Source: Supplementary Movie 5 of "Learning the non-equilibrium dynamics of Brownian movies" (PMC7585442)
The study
The authors develop a tracking-free way to analyse time-lapse movies of fluctuating systems, working from pixel intensities instead of tracked objects. They test it on computer simulations; no living cells are filmed.

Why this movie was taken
It is a small region of interest cropped from Supplementary Movie 4, used as input for force inference. The simulation is a 20 x 20 triangular network of elastic filaments, inspired by cytoskeletal assemblies: nodes joined by Hookean springs, 20% of bonds removed at random, rigid outer boundary. Nodes are randomly set hot (T = 0.25, probability 0.2) or cold (T = 0.05), which drives the network out of equilibrium; this is the higher-temperature data set. Frames imitate fluorescence microscopy, with measurement noise and Gaussian blur for limited resolution. Green is simulated intensity of the imaged network; it does not report temperature. Single panel, 30 x 30 pixels, 1000 frames. Simulation time step 0.005 (model units); time between frames and physical scale not given.

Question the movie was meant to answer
How do pixel intensities in this small region change over time, and what can they tell about the forces acting there?

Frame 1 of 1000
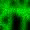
The system is a simulated stand-in for a cytoskeletal meshwork, not a living cell: nodes joined by Hookean springs in a triangular lattice, one bond in five missing, with the outer edge held rigid. Thermal kicks displace each node and its springs pull it back toward the neighbours. Because hot and cold nodes share bonds, energy flows steadily from hot to cold and the network cannot reach equilibrium. In real actomyosin, motors burning ATP break equilibrium; here unequal temperatures play that part. The experiment asks whether pixel fluctuations alone, without tracking nodes, reveal the forces in this small patch.

In this first frame the network is caught in one instantaneous configuration. Filaments overlap into a broad, intense band across the patch, probably where several bonds meet at nodes, and fainter strands branch from it. Between two of these strands lies a nearly empty mesh opening, with smaller, dimmer gaps elsewhere. The large opening may reflect a removed bond or just the spacing of the lattice at this moment; blur merges neighbouring filaments, so individual bonds cannot be counted. Intensity reports where filament lies, not how hot it is, so hot nodes cannot be picked out, and forces can only be inferred from how the strands move next.

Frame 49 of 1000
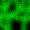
The band of filament now sits deeper in the large opening, probably because thermal kicks have displaced the node or nodes where its bonds meet. It did not drift there steadily: it shifted toward the opening, swung back by about frame 25, then moved in again, furthest between frames 41 and 49. That stop-and-return motion is what noise working against elastic recoil should produce. As the large opening shortens at its band end, the gap on the band's opposite side deepens and widens, so filament has been moved rather than lost. The smaller gap beside the large opening has largely filled in, and part of the band has thinned, suggesting that neighbouring nodes are also moving, not necessarily together.

The two strands flanking the large opening persist throughout, as expected for springs that never break. This makes the opening more likely a lasting feature of the lattice than a momentary arrangement. Bonds trailing the displaced band are probably stretched and pulling it back, but one excursion cannot show whether a hot node drove it.

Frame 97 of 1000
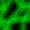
The network has recoiled and then been kicked further the same way, as expected for an overdamped spring mesh in which thermal noise keeps undoing what elasticity restores. The band first withdrew from the large opening, and by frame 73 filament had almost closed the gap on its opposite side. It then reversed, moving fastest between frames 81 and 97, and now sits deeper in the opening than at frame 49. Behind it, the opposite gap has stretched into a long oblique slot.

The slot's lower end cleared as a smaller gap beside one flanking strand, visible near frame 73, filled in. Neighbouring nodes therefore probably shifted together, coupled through shared bonds. The smaller gap beside the band opened and closed on its own schedule, so the coupling is only partial.

Both flanking strands persist, supporting a lasting opening. A large swing alone does not identify a hot node: cold nodes also fluctuate, especially where bonds are missing. Showing departure from equilibrium requires directed cycles among pixel intensities over many such swings.

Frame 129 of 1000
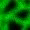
The displaced band has now recoiled, but only along part of its length. Through about frame 118 it stayed pressed toward the large opening while the oblique slot behind it widened and lengthened. Its portion nearest the slot then swung back quickly: filament refilled the slot's lower end by frame 124, and by frame 129 the large opening had extended into the space left behind. Stretched bonds probably drove this return, perhaps helped by a favourable kick, since elastic recoil and noise act together.

The other portion of the band moved the opposite way. The smaller gap beside it flickered until frame 118, then opened sharply and stayed open as filament below it shifted toward the network's lower side. The two portions probably belong to different nodes, each following its own noise and springs, so the band does not move as one rigid unit.

The flanking strands have spread apart yet persist, widening the large opening. Such out-of-step motion between neighbours is what force inference needs to sample, but this single swing reveals no directed cycle.

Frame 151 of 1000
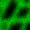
The network has reversed the last swing: the portion of the band nearest the oblique slot is again displaced toward the large opening. It moved in steps, starting between frames 129 and 136, nearly pausing until frame 147, then advancing again by frame 151. The slot lengthened behind it into one continuous gap, while the large opening shortened. A return this soon after recoil suggests fresh thermal kicks, perhaps aided by pull from neighbouring nodes.

The other portion of the band again moved the opposite way. The gap beside it partly filled by frames 136 to 140, then reopened further from the large opening as the filament below it shifted back. Two opposed swings hint at a tilting motion shared through bonds, but independent noise could produce the same pattern.

The flanking strands drew closer, undoing their earlier spread, and the gap beyond one of them widened. This is consistent with whole strands moving sideways between neighbouring meshes.

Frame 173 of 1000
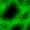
The strand separating the oblique slot from the smaller gap has moved into that gap, so one mesh grows as its neighbour shrinks. This is expected when displaced nodes carry a shared bond with them. The bright junction at the strand's upper end, probably a node, shifted away from the slot and toward the band, while the slot became shorter and broader. Filament closed the slot's far end by about frame 166, and the strand's lower part moved most between frames 169 and 173. The smaller gap alternately filled and cleared before filling again by frame 173, suggesting repeated kicks rather than steady transport.

The band crept further into the large opening. This time both its portions moved the same way, which weakens the earlier hint of a tilting motion. The flanking strands spread again, narrowing the gap beyond one of them. The displaced bonds are probably strained, but pixel intensity cannot separate elastic pull from thermal kicks within a single excursion.

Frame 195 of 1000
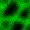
The network has reversed its last long excursion: the band has recoiled out of the large opening and now presses into the oblique slot, probably because strained bonds pulled it back while new kicks added to the motion. The strand bordering the smaller gap returned first, reopening that gap by frame 177 while the band had barely moved. The band jumped into the slot's lower end between frames 180 and 184, partly fell back by frame 188, then advanced again to its furthest point at frame 195. As the slot shortened, the large opening extended behind the band, so filament was displaced rather than lost.

Beyond one flanking strand, a dim mesh emerged below the band from frame 184 and remained, probably as the rising band uncovered space there. The flanking strands themselves hardly shifted, so the large opening grew by lengthening rather than by widening.

The strand's earlier return suggests that neighbouring nodes relax at different times despite shared bonds. This order could also come from independent kicks; only repeated swings in the same order would indicate a directed cycle.

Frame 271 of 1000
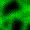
The strand between the oblique slot and the smaller gap has made a large swing, probably because the bright node at its upper end was displaced and pulled its bonds along. The strand first leaned into the slot, narrowing it and opening the gap widest near frame 208. It then reversed steadily: the gap was nearly filled by frame 246, dimly reopened near frame 258, and closed by frame 271 as the node came down toward the band. Brightening there reflects converging filament, not heat or new material.

The band followed a different schedule. It slipped slightly back toward the large opening near frame 208, then rose into the slot mainly between about frames 243 and 260, once the gap had nearly filled. It kept most of that height to frame 271, with the opening longer behind it.

The gap was also closed near frame 173, but the band then lay in the large opening, so strand and band are not locked together. Such a lag could trace a loop in pixel intensities, but the loop is incomplete, and independent noise produces chance loops too.

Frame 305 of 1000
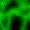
The network has driven the band much further into the oblique slot, in an abrupt move that followed a partial retreat. By frame 277 the band had slipped back toward the large opening, and it stayed there with only small shifts through frame 294. It began rising by frame 299, then jumped by frame 305, filling much of the slot while the large opening lengthened behind it. Elastic recoil from the retreat may have begun the rise, but so sudden a move after a pause probably needed fresh kicks in the same direction.

Both portions of the band rose, and the dim mesh beyond the flanking strand deepened and extended upward, so neighbouring nodes probably moved together through shared bonds.

The smaller gap dimly opened near frame 282, closed, then faintly reopened by frame 305 with the band raised. That extends the possible loop begun near frame 208, but the gap's flicker makes a directed cycle unproven.

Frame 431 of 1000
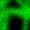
The network has made another full swing: the band slipped back toward the large opening, was driven deep into the oblique slot, and is now recoiling. By frame 326 the slip had left the slot long, and the smaller gap opened widest near frame 330 before dimming to a remnant by about frame 340. The band then rose, jumping between frames 347 and 353 and climbing on to a peak near frame 377, where it almost closed the slot and drew the large opening up behind it. From about frame 380 to 431 it sank back and the slot reopened, probably as strained bonds relaxed while kicks continued.

The gap's remnant lingered to about frame 371 and was closed by frame 389. It stayed filled except for faint, brief dimming near frames 411 to 417, with bright filament crowding there, probably converging bonds. The flanking strands spread by frame 431, filling the dim mesh beyond one and narrowing the gap beyond the other.

The gap filled most of the way before the band rose, as it did after frame 208. That repeated order modestly strengthens the case for a directed cycle, but two swings can agree by chance, and this time the gap showed no lasting reopening while the band stood high.

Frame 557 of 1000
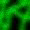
The network has pulled apart the bright crowd of filament that had filled the smaller gap almost without a break since about frame 389. The gap stayed closed through frame 525, flickered dimly open and shut until about frame 547, and cleared sharply by frame 553, with filament now above and below it. Loss of the bright patch as strands separate supports converging bonds rather than new material. The jump was probably driven by fresh kicks on neighbouring nodes, with strained bonds helping.

Meanwhile the band made its own swing: it almost closed the oblique slot by frame 473, let it reopen obliquely by frames 494 to 536, then rose again near the slot by frame 557 as its other portion sank. This opposed motion revives the tilting hint from frame 151. But the slot closed and reopened while the gap stayed shut, so their coupling is loose and the earlier order does not repeat here.

The flanking strands drew together, narrowing the large opening and widening the gap beyond one of them, undoing their earlier spread.

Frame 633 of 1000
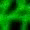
The network has undone the band's upward swing: the band sank back and now blunts the end of the large opening, probably because strained bonds recoiled while kicks added to the motion. It only wavered through frame 607, dipping near frame 587 and filling most of the slot near frame 593, then moved mainly between frames 608 and 633. The slot lengthened behind it into a long oblique gap, again showing displacement rather than loss of filament.

The smaller gap stayed open through frame 629, though it changed shape and dimmed at times, then largely filled within a few frames by 633. The bright junction above it came down at the same time, uncovering a dark space beyond, so a node there probably carried its bonds into the gap. The band retreated first and the gap filled last. This pairing resembles frame 173 but not frame 326, when the gap was open during a retreat, so coupling still looks loose.

The flanking strands spread slightly again, widening the large opening and narrowing the gap beyond one of them.

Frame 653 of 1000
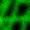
The network has sprung the smaller gap open again, probably because the node above it recoiled from its displaced position with fresh kicks adding to the motion. The gap stayed largely filled through frame 643, cleared abruptly by frame 646, then deepened and spread upward until frame 653. The bright junction above it withdrew as it opened, and filament refilled the dark space beyond. This reversal of the previous swing supports a node carrying its bonds back and forth.

The strand between gap and slot leaned the other way, into the slot, leaving it narrower. Meanwhile, the band moved further into the large opening, and one flanking strand shifted inward, narrowing the opening while a dim mesh reappeared beyond that strand.

A wide gap, narrowed slot and lowered band also occurred together near frame 208, so this configuration recurs. But the gap was also open with the band raised at frame 557. Recurrence alone shows no preferred direction of cycling, since an equilibrium network would also revisit configurations.

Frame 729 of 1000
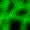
The network has squeezed the smaller gap from two sides, probably because nodes above and below it were displaced toward each other, bringing their bonds along. The band first rose briefly near frame 678, then sank to its lowest near frame 700, leaving the slot long and upright and the gap wide. From about frame 701 the bright junction above the gap came down, uncovering a dark space beyond. The band reversed almost at once and rose quickly through frame 709, while the strand swung into the slot and nearly filled it. A dimmer slot reopened by frame 713, and the band climbed more slowly to frame 729 as the large opening lengthened behind it. Strained bonds probably started this recoil, with fresh kicks adding to it.

The flanking strands spread, widening the large opening.

Gap and band changed nearly together here, and the gap was still wide when the band made its main jump. This swing therefore does not repeat the order seen after frames 208 and 330, when the gap had mostly filled before the band rose, and it gives no support to a directed cycle.

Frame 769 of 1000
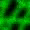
The network has completed the band's upward swing and reversed it, carrying the band back toward the large opening, probably through recoil of strained bonds reinforced by new kicks. The band first kept rising and nearly filled the oblique slot by frame 742. The slot's upper end reopened by frame 749, then the band sank quickly through frame 762 and more gradually to frame 769. The slot is now long and nearly empty, while the large opening has shortened, so filament again moved between meshes.

The smaller gap stayed open throughout. It shrank and dimmed around frames 749 to 759, then deepened and lengthened downward as filament below it sank. Both portions of the band therefore descended, probably through shared bonds, rather than tilting. The flanking strands drew together, widening the gap beyond one of them.

After frames 208 and 330 the gap filled most of the way before the band rose; here the band completed its rise with the gap open. That weakens the case for a preferred order.

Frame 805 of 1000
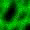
The network has driven the band so far into the large opening that only a remnant of that mesh remains in the patch, then swung the neighbouring strand into the smaller gap. The band sank mainly through about frame 779, then crept slightly lower. The oblique slot extended downward behind it, so filament was again displaced, though the opening may persist beyond the cropped edge.

Meanwhile, the strand leaned into the slot, narrowing it as the gap grew to its widest near frame 793. It then reversed: the bright junction above the gap began descending by frame 799 and filled most of the gap by frame 805, while the slot widened and the space beyond the junction dimmed. This fast reversal probably combined recoil of strained bonds with fresh kicks on that node.

As after frames 208 and 330, the gap closed before any rise of the band. That recurrence modestly favours a preferred order, but the band has not yet risen, and the swing to frame 742 still argues against one.

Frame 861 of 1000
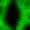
The network has thrown the strand beside the slot fully into the smaller gap, closing that mesh and leaving the slot larger than at any earlier point. The strand probably followed nodes displaced at its ends, with successive kicks outpacing elastic recoil. The gap first reopened by frame 814 and stayed dimly open through frame 833. It then shrank by frame 842 and was filled by frame 852, and the slot kept broadening to frame 861 as filament crowded where the gap had been.

The band stayed low and moved lower still after frame 833, so the slot now reaches almost to the patch's edge; the large opening had already left view by about frame 813. Bonds bordering the enlarged slot are probably strongly strained.

The closure at frame 805 was only a brief excursion, so it should not count toward a preferred order. The lasting closure again occurred with the band low, as after frame 208, but the band has yet to rise.

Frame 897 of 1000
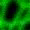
The network is recoiling from its extreme stretch: the band rose back into the oblique slot and the strand beside it swung out of the smaller gap, probably as strained bonds relaxed while kicks continued. The band's return was uneven. It rose fastest at the start, reaching well into the slot's lower end by frame 869, held there to about frame 873, slipped partly back by frame 881, then rose again between frames 885 and 891. The strand leaned into the slot during that last rise, and the smaller gap dimly reopened by frame 891 and persisted. Faint dimming below the band hints that the large opening is returning, while the mesh beyond the flanking strand extended upward, so neighbouring nodes probably moved together.

The gap closed with the band low, the band then rose, and the gap faintly reopened, much as between frames 208 and 305. Because the gap also filled first after frame 330, this modestly strengthens the case for a directed cycle. But the swing to frame 742 ran without closure, and a few matches could be chance.

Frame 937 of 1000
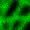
The network has continued the recoil begun in the last note: the band is back near the middle of the patch, blunting the oblique slot, and the large opening has returned beneath it, between its flanking strands. The band first slipped back at frame 904, lengthening the slot, then rose again by frame 910 and advanced in steps, mainly after frame 924. The opening emerged from about frame 913, faded near frame 925 and was clear by frame 937, so it had been displaced or filled over, not lost. Relaxing bonds probably drove this return, with kicks causing the setback.

The smaller gap almost closed at frame 904, so its faint reopening in the last note was not yet lasting. It cleared from frame 910 and is now wide, as the strand beside it leaned into the slot and narrowed it.

A wide gap, a narrowed slot and the band at this height recall frame 653 more than frames 557 or 742, when the slot was short or filled. The gap cleared well before the band's main rise, so the match to the earlier sequence is loose and a directed cycle remains unproven.

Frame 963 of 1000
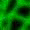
The network has again kicked the band deep into the oblique slot, after a setback. The band held its height through frame 946, slipped back by frame 954 as the slot lengthened and the large opening dimmed, then sprang upward by frame 959 and further by frame 963. The slot is now short, while the opening is wide and almost empty. Recoil from the setback may have begun this rise, but its speed and its overshoot past the frame 937 position probably needed fresh kicks.

The portion nearest the slot rose most, while the band's far end sank slightly, so the band tilted or bent rather than moving rigidly. The flanking strands spread, filling much of the mesh beyond one of them.

The smaller gap shrank near frames 946 to 950, then reopened and widened as the band rose, much as around frame 742. A band rising without closure of the gap is another counterexample to a fixed order, so a directed cycle remains unproven by eye.

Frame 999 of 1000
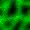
The network peaked and then recoiled: the band was kicked even deeper into the oblique slot, almost closing it by frame 975, and then sank back toward the large opening. It had slipped slightly at frame 969, so the jump probably needed fresh kicks. The return began by frame 981, was fastest to about frame 987 and slowed after that, as expected if strained bonds were relaxing while noise continued. The slot is long again, and the opening is reduced to a narrow oblique slit.

One flanking strand leaned inward, adding to that narrowing and widening the dim mesh beyond it. The strand beside the slot straightened toward the smaller gap, which shrank but never closed. Neighbouring meshes therefore traded space through shared bonds.

The movie ends with this swing unfinished. Across it, strands and meshes recur while their order varies, so coupling is visible but a directed cycle is not established by eye; that needs the statistics of pixel currents over all frames.

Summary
This simulated elastic meshwork, a stand-in for a cytoskeletal assembly, balances thermal kicks against spring recoil. Hot and cold nodes share bonds, so heat flows through the network and keeps it out of equilibrium, a role played by motors in real actomyosin. In this patch, a filament band moved between the large opening and an oblique slot, while a neighbouring strand swung between the slot and a smaller gap. The band began high at frame 1, lay low by frame 173, rose abruptly at frame 305, peaked near frame 377 and stayed high to about frame 607. It was low again near frame 700, rose to near frame 742, then sank until the large opening was only a remnant at frame 805 and gone from the patch by about frame 813. The slot was largest at frame 861. The band then recoiled, nearly closed the slot at frame 975, and was sinking again by frame 999. Meshes traded space and openings returned, as expected when unbroken bonds are displaced and pulled back.

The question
The movie answers this partly. Pixels brighten and dim as filament moves across them, often oppositely in the slot and large opening (frames 173, 557, 805, 999; correlation about -0.8 over the movie). Reversals after large excursions, especially frames 861 to 937, are consistent with elastic restoring forces. Partial co-movement of band and strand suggests forces shared through bonds. However, thermal kicks can also produce reversals, and blur and cropping hide nodes and outside bonds. Neither force size nor node temperature can be read by eye. The gap filled before the band rose after frames 208 and 330 and before the rise that began at frame 861, which hints at a cycle, but the rises to frames 742 and 963 ran with the gap open. Over all frames, band height and gap openness show almost no net circulation, well within chance. That does not exclude cycles in other pixel combinations; force inference needs pixel drift and current statistics over all frames.

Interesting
First, the band's portions moved oppositely at frames 129, 151 and 557 but together at 173, 305 and 769. This could mean that several deformation modes, such as bending and translation, share the patch. I am fairly sure of the motion, less so of the modes; principal component analysis and comparison with true node positions would test it.

Second, the smaller gap stayed filled from about frame 389 to 525, apart from faint dimming near frame 411, while the band swung beside it. Missing bonds may leave a locally soft, slowly relaxing region, though chance could explain one episode. My confidence is low; compare gap lifetimes with the bond map and repeat runs after restoring individual bonds.

Third, the large opening vanished from the patch by about frame 813, then returned. The wider parent movie shows part of it persisting just outside the crop, so it was displaced and compressed rather than lost. In real meshworks, an apparent pore loss might likewise be reversible displacement rather than remodelling. I am confident about the recovery here, but the cellular parallel is speculative; imaging a wide area of a real meshwork with marked filaments or crosslinks would test it.

